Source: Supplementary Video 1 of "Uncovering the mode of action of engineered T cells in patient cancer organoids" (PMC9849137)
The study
The authors culture human T cells engineered to recognise tumours with organoids grown from patients' tumours, film them live in 3D, track single T cells, group them by behaviour and relate this to gene expression. The T cells are TEGs (carrying a γδ T cell receptor), WT1 T cells or ROR1 CAR T cells.

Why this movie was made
It is an edited visual summary of the technology and the study, so scenes, layouts and scales change. Raw images in the paper show organoids yellow, T cells blue and dead-cell dye red; CD4+ and CD8+ TEGs can be labelled separately. In 3D renderings organoids are grey or transparent; T cells and their track lines may be coloured by behaviour group, cell type or time, so scene labels matter. The last scene has NCAM1- TEGs left and NCAM1+ TEGs right (NCAM1 is a surface protein). Imaging was every 2 or 30 min, up to 24 h; each scene's timing is not stated.

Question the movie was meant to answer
How do individual engineered T cells move, contact organoids and affect them, and do T cell types differ?

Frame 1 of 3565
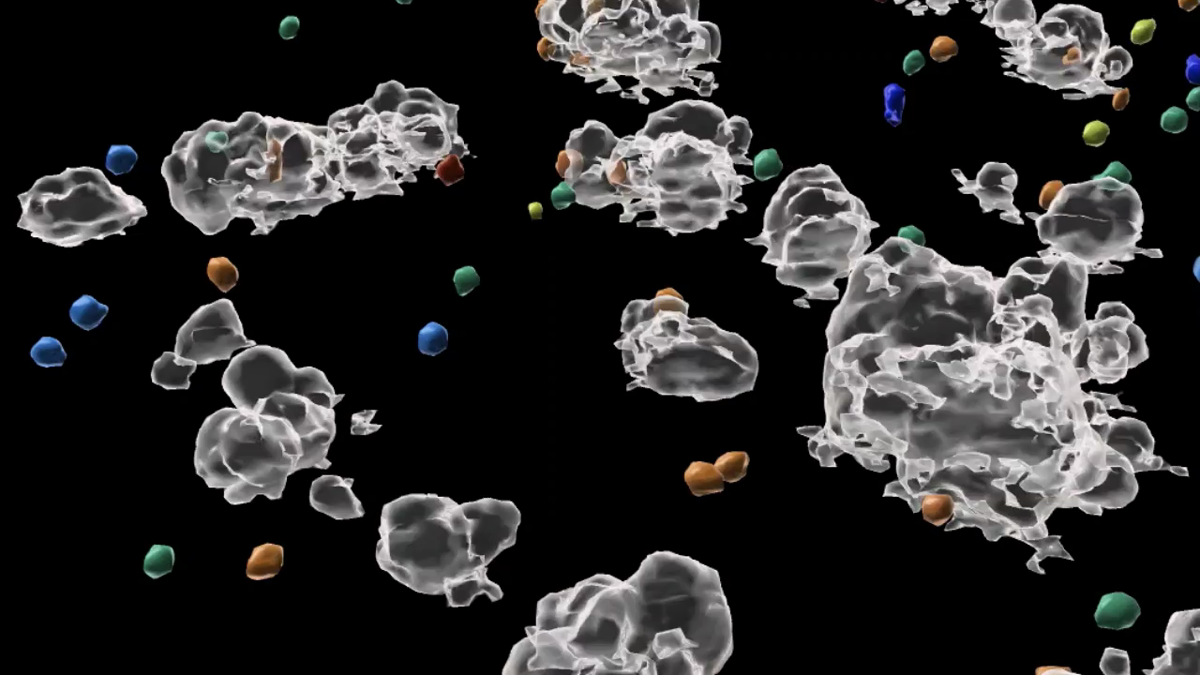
Engineered human T cells share this culture with organoids grown from a patient's tumour, and each must find a tumour cell by crawling before its introduced receptor can act. From other work, TEGs sense metabolic changes in tumour cells through their γδ receptor, whereas CAR T cells bind a surface antigen such as ROR1. Either kind of recognition normally arrests the T cell, builds a synapse and releases perforin and granzymes, which drive the target into apoptosis; the T cell may then detach and search again. The experiment asks how much individual cells differ in this cycle of search, contact and killing.

Here the population is already divided between searching and contact. Many T cells lie alone in the spaces between organoids, while others sit against organoid surfaces. One is partly covered by the edge of a small organoid, so it is either pressed into it or lying behind its transparent rendered surface. Two free T cells touch each other. The T cells carry several codes, probably behaviour groups, though this scene has no key. The organoids range from small clumps to a large, many-lobed mass, and their ragged outlines may be partly surface reconstruction, so they are not evidence of killing. A single frame cannot separate a lasting engagement from a passing touch.

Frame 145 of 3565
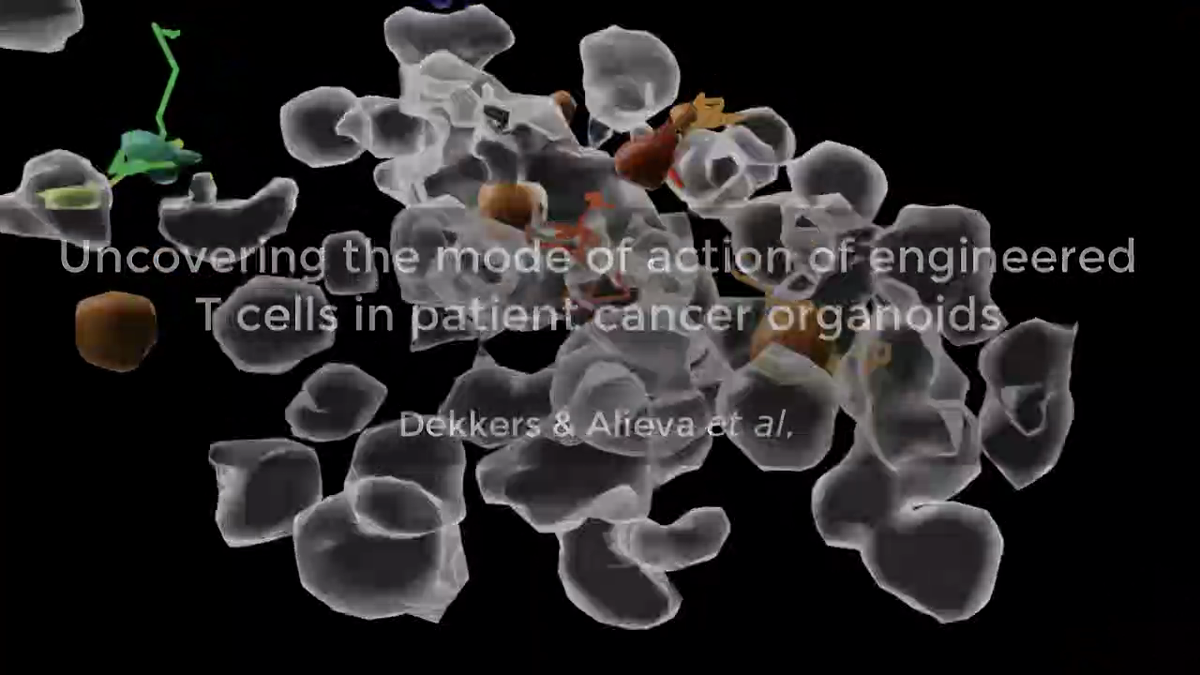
The T cells are now clearly crawling, and they differ in how they search. Some cross the open space between organoids, leaving long tracks with straight runs and sharp turns, one of which leads to an organoid. Others barely shift, trailing only short knots. The tracks folded back and forth over organoids come mostly from cells sharing two related codes, which supports reading the codes as behaviour groups. Such confined movement is what repeated scanning or tethering to tumour cells would produce; receptor recognition probably holds these cells there, although crowding could also slow them.

One organoid that stays in view during the approach changes from a continuous, lobed mass into a scatter of separate rounded pieces, while folded tracks build up inside it and several T cells sit among the pieces. The enlarging view would make lobes easier to see, but it would not open gaps between them, so the tumour cells are probably losing adhesion under T cell attack. No dye is shown here, so whether the separated cells are dead, and which T cell was responsible, remain unproven.

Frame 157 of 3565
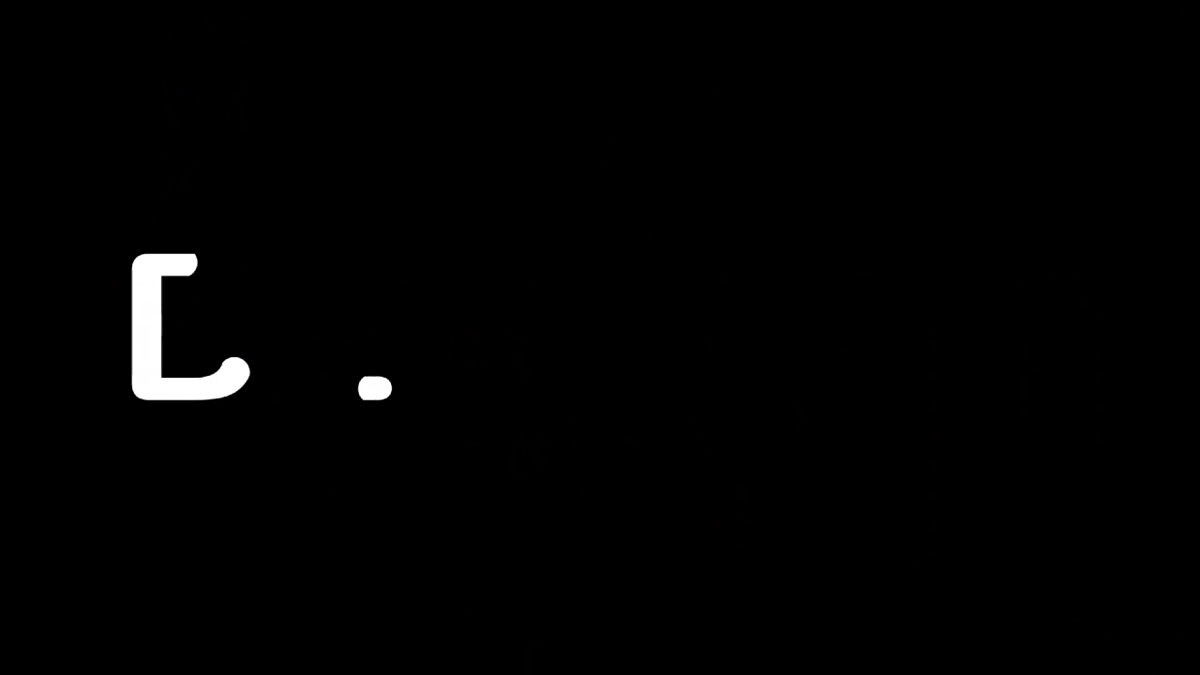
No T cell or organoid can be followed over this interval, because the culture scene fades out and an animated title takes its place. The loss of the cells is an edit, not tumour cell death or T cell departure. The opening scene therefore ends with its main question open: several T cells were still on or among the organoid lobes with short, folded tracks, but none was seen to complete a contact, kill a target and detach. Those confined cells were probably engaged with tumour cells, yet only a longer recording of the same contact together with the dead-cell dye could tell productive killing from scanning that fails to trigger the receptor. Because the next scene may use another organoid, T cell product or time scale, its cells should not be read as later stages of these ones.

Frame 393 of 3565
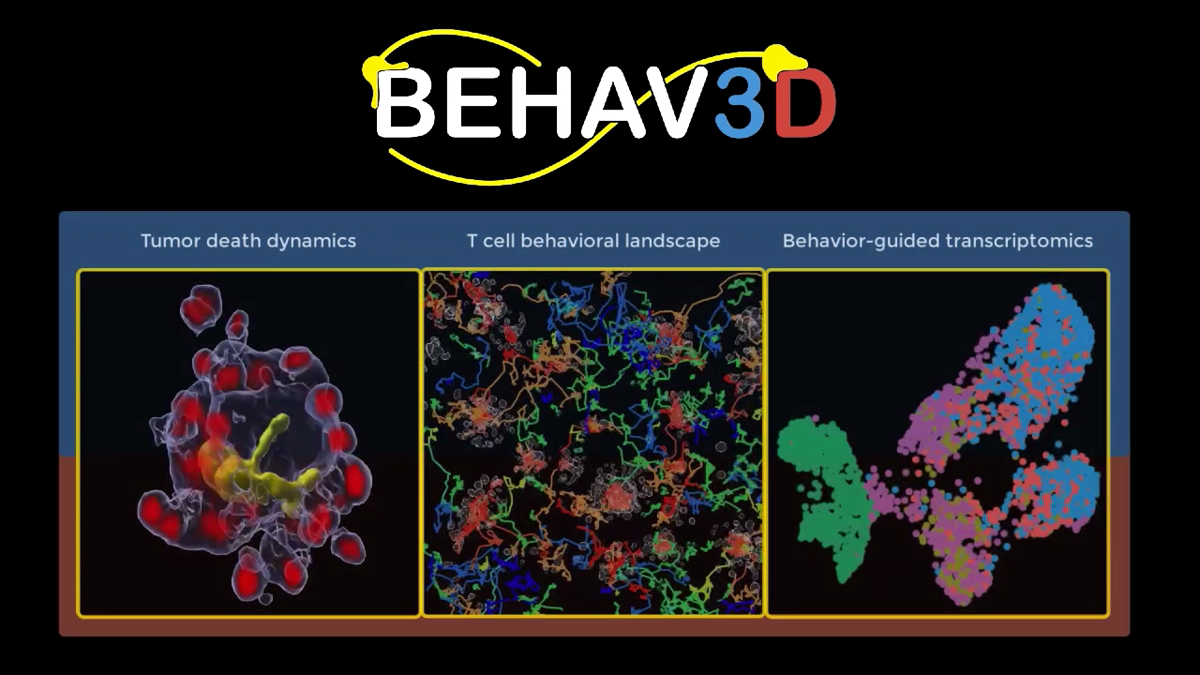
One engineered T cell appears to attack several tumour targets in turn, in the first scene labelled with dead-cell dye. The organoid is at first a many-lobed mass without visible dye, with one T cell at its edge. A second T cell arrives and crawls over and between the lobes, alternately rounding and spreading, as a cell probing with its receptor would. During its stay the organoid shrinks to about half its starting outline or less, and loose pieces around it take up dye, which reports lost membrane integrity and fits perforin and granzyme damage. The T cell then pulls away, drawn out with a thin tail still touching the organoid, and crosses open space.

Probably the same cell next reaches three tumour cells. It presses against one, which then loses most of its tumour signal and remains as a faint, partly stained ghost, while the T cell turns to the others and moves on with two still standing. This is close to a kill seen directly, although dying neighbours were there before it came. At a last cluster, which also sheds stained pieces, a second T cell is present and identity is lost.

The summary panels that follow show an organoid with dye in most outer lobes and a track map in which one behaviour group concentrates over organoids while others cross the gaps.

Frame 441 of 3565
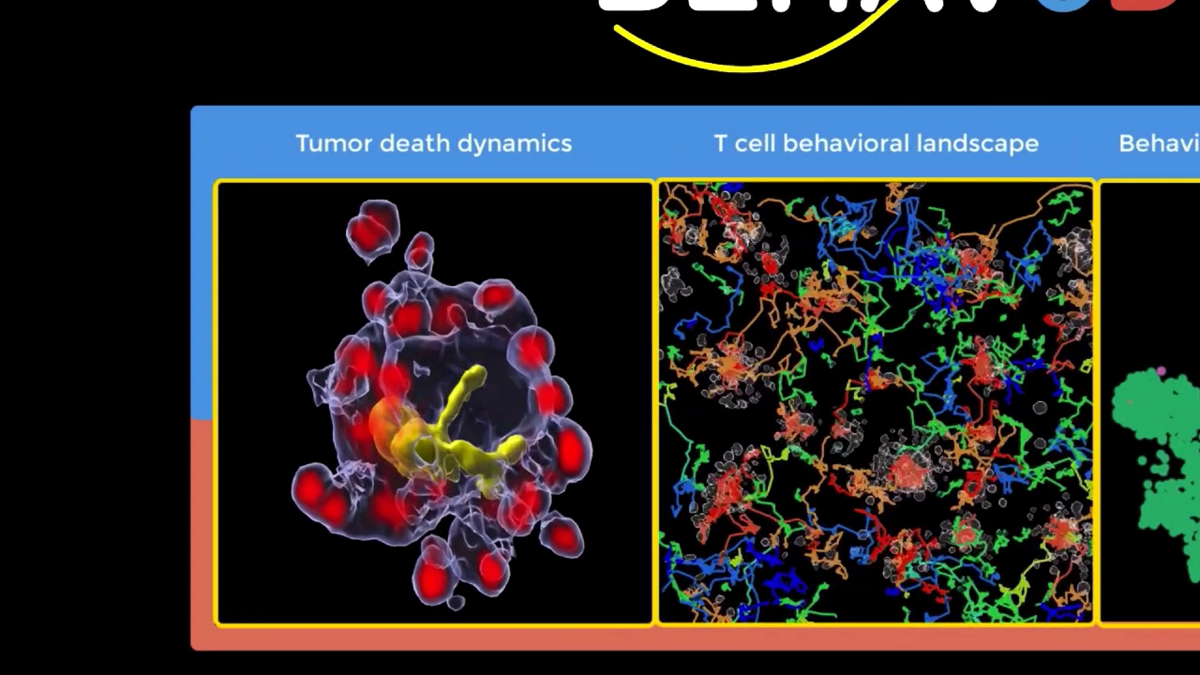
No T cell moved and no further tumour cell died over this interval, because the same summary stills were held and then enlarged. They show outcomes, so they add nothing about the order of contact and death.

The enlarged organoid does show how death is distributed: dye fills discrete rounded lobes around its rim, and a few stained pieces lie apart from the main mass. Tumour cells are therefore probably dying one by one and rounding up or shedding, as apoptotic epithelial cells do elsewhere. The long, branched body, probably a T cell, touches only part of this rim. The more distant deaths could reflect earlier visits, other T cells not drawn or spontaneous death.

Among the transcriptomic points, one group is nearly separate while two others intermingle, so some categories probably share gene-expression programmes. Without a key, what defines them remains unknown.

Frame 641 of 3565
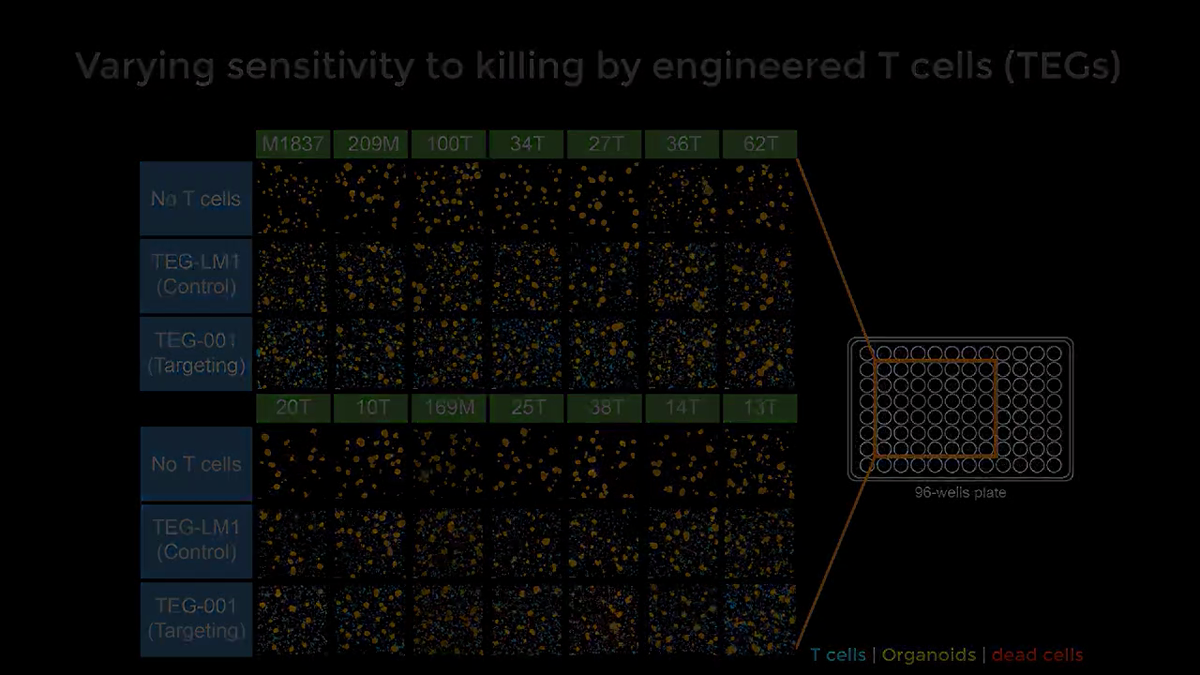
One organoid is destroyed here from near-whole to nothing but dead cells. The tumour-death panel starts playing from an early time, with a smooth organoid that carries a single T cell and a small dying body on its edge. More T cells then flatten and stretch over the wall, stained cells bulge outward, and the body shrinks beneath branched T cells until only a ring of separate stained cells remains, with no T cell drawn in contact. Death spreads along with T cell engagement and begins at the outside, as repeated perforin and granzyme hits plus failing adhesion would produce, although only selected T cells may be drawn.

TEG-001 cells kill some patients' tumours far more than others, so tumour properties as well as T cell behaviour shape the outcome. Across fourteen cultures, dye builds up in the TEG-001 wells of the second set, most clearly 10T, 169M, 38T, 14T and 13T and least in 20T, while M1837, 209M and 100T remain mostly unstained despite many T cells. Wells without T cells, or with control TEG-LM1, show much less dye. From other work, LM1 carries a mutated, non-functional receptor (PMC6419469), so receptor signalling probably causes these deaths. Resistant tumours may present too little BTN3A/BTN2A1 ligand, or withstand cytotoxic granules. The dye vanishes near the end because the recording restarts, not because cells recover.

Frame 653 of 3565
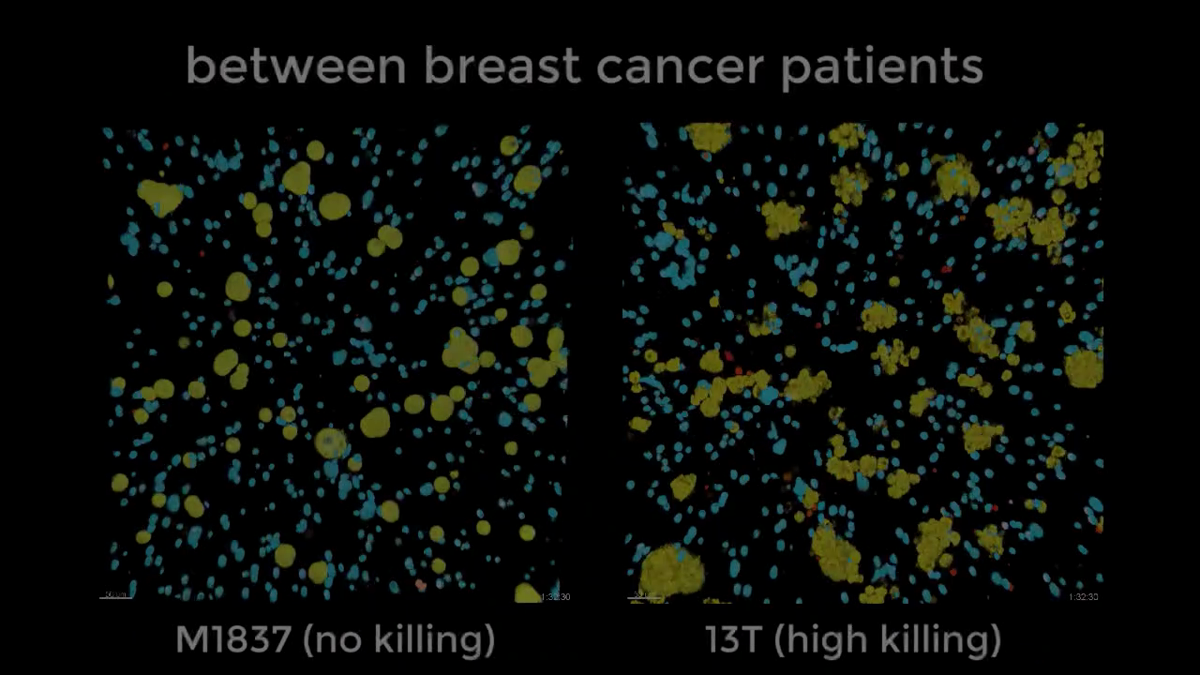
TEG killing has barely begun in either tumour culture, even though 13T is labelled as highly killed and M1837 as not killed. T cells are plentiful around both sets of organoids, and only scattered small bodies carry the dead-cell dye, somewhat more of them in 13T. The panel clocks read about 1:32:30, probably hours, so this may be the phase when T cells are still searching, before much perforin and granzyme damage has accumulated.

The tumours already differ in architecture. M1837 cells form smooth, rounded, compact organoids, while 13T cells form grape-like clusters of loosely joined cells. Looser adhesion could expose more tumour surface to T cells, but ligand display or resistance to granzymes may matter more, and this comparison cannot separate them. Because 13T is lobed with so little dye, a lobed outline alone is not a sign of damage; damage has to be judged from a change in the same organoid.

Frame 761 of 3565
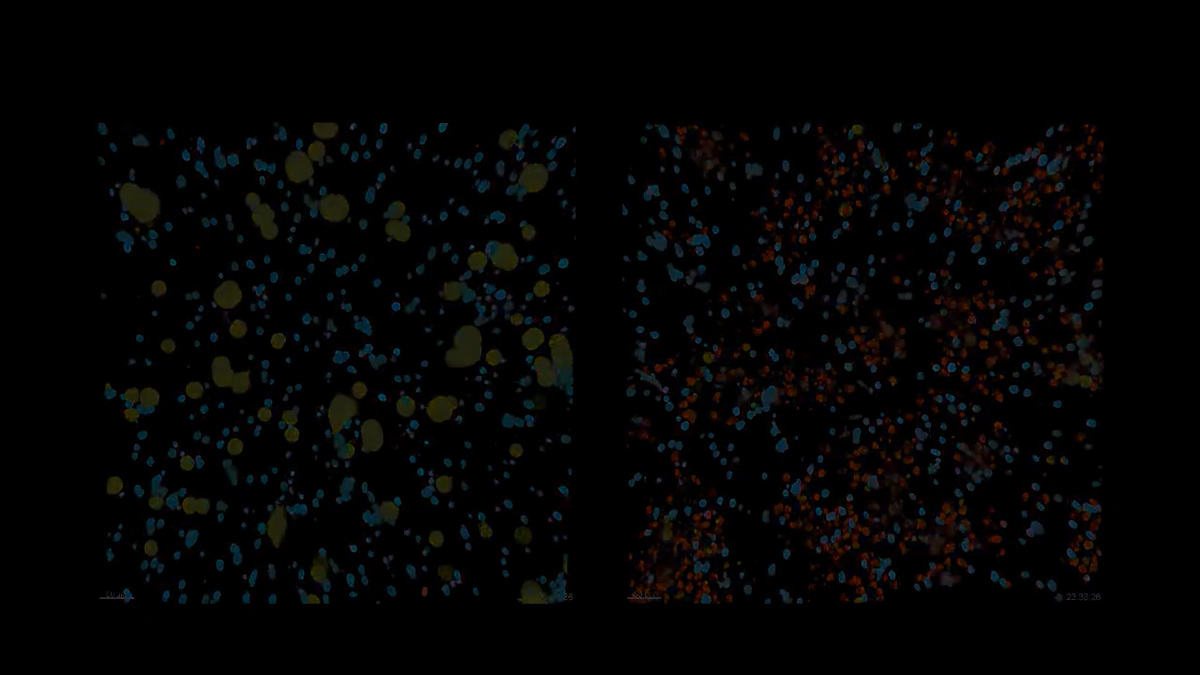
TEGs destroy nearly all of the 13T tumour within a day, while M1837 organoids stay whole among similarly abundant T cells. By the clock, 13T clusters are mostly intact at about 5 h, with dye scattered among their cells. Over the next 10 h or so, they break into separate rounded cells that lose tumour signal and take up dye, as membranes fail; unstained tumour falls to about half of its early area by 11 h and about a tenth by 20 h. Small clusters go first and the largest mass lasts longest, probably because T cells must work inward from its surface and each needs time to kill repeatedly.

M1837 organoids keep their smooth outlines with almost no dye, so T cell supply is not the limit; weak receptor triggering or resistance to granzymes is likelier. Paler T cells become more common in both cultures, more so in 13T, possibly from dye uptake and their own death. Their presence beside unharmed M1837 shows that this change does not require tumour killing.

Loose lobes are 13T's starting form, but dispersal into stained single cells does accompany its death.

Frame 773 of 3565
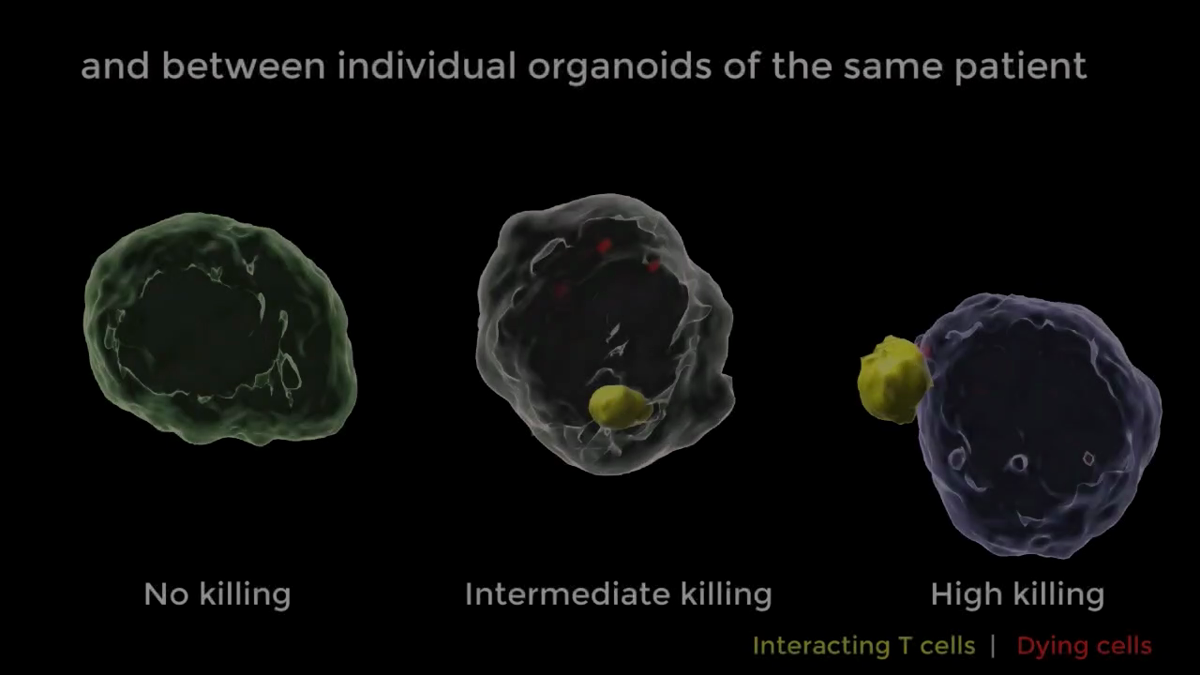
Organoids from one patient can respond differently to the same T cells, so patient-level sensitivity like that of 13T and M1837 is not the whole explanation. Three single organoids are labelled no, intermediate and high killing, with only interacting T cells drawn. A T cell at the edge of the no-killing organoid is soon gone and leaves no dye, so this contact probably ended without a lethal hit. The intermediate organoid gains a T cell, with a few dye spots in its wall away from that contact. The high-killing organoid first has a T cell and a separate dying body on its rim; then a T cell sits beside a small dye spot, though rotation could have rearranged them.

All three organoids remain largely whole, so the labels probably describe later outcomes. Their inner outlines suggest a central lumen, which would make the outer surface the main route of attack. Siblings may differ in ligand display, granzyme resistance or simply chance T cell visits. The scene is still fading in, so brighter dye is not evidence of more death.

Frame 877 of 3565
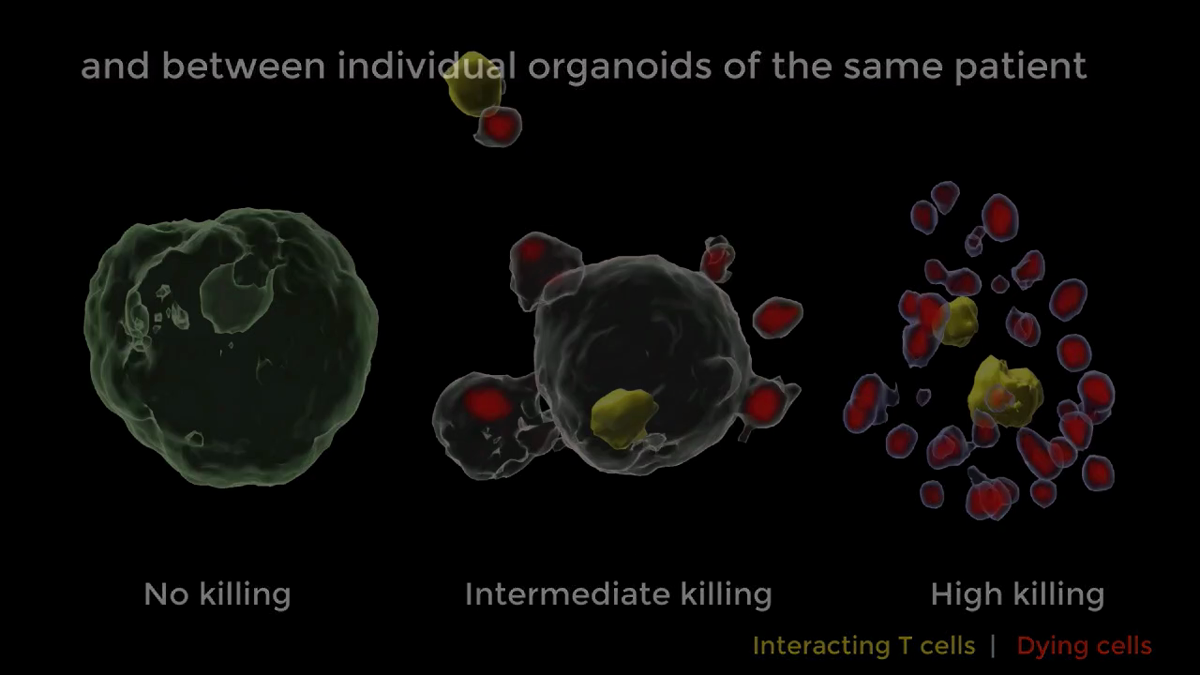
Sibling organoids now reach the outcomes their labels foretold, and the amount of T cell engagement parallels them. On the high-killing organoid, several T cells gather, flatten and send thin processes over the surface. Dye first marks a few wall cells, some beside T cells, then spreads around the wall as stained cells bulge outward. The wall then breaks into separate dead cells around an empty centre, supporting a lumen enclosed by a thin epithelium. Several T cells probably deliver additive perforin and granzyme hits, while each lost neighbour weakens adhesion. T cells disappear from contact once the wall has collapsed, and two are later back among the remains.

The intermediate organoid keeps one or two T cells and sheds stained cells outward, yet its core stays closed and smooth. Survivors probably seal the gaps, as epithelia do when extruding dying cells. The no-killing organoid receives one further brief contact. It shows a small dye spot in its wall before that contact, soon lost, and only faint specks later, then enlarges by about a fifth in outline, probably by growth. A rare death without spread is therefore tolerated here. Fewer contacts could reflect poor ligand display or chance, since only interacting T cells are drawn.

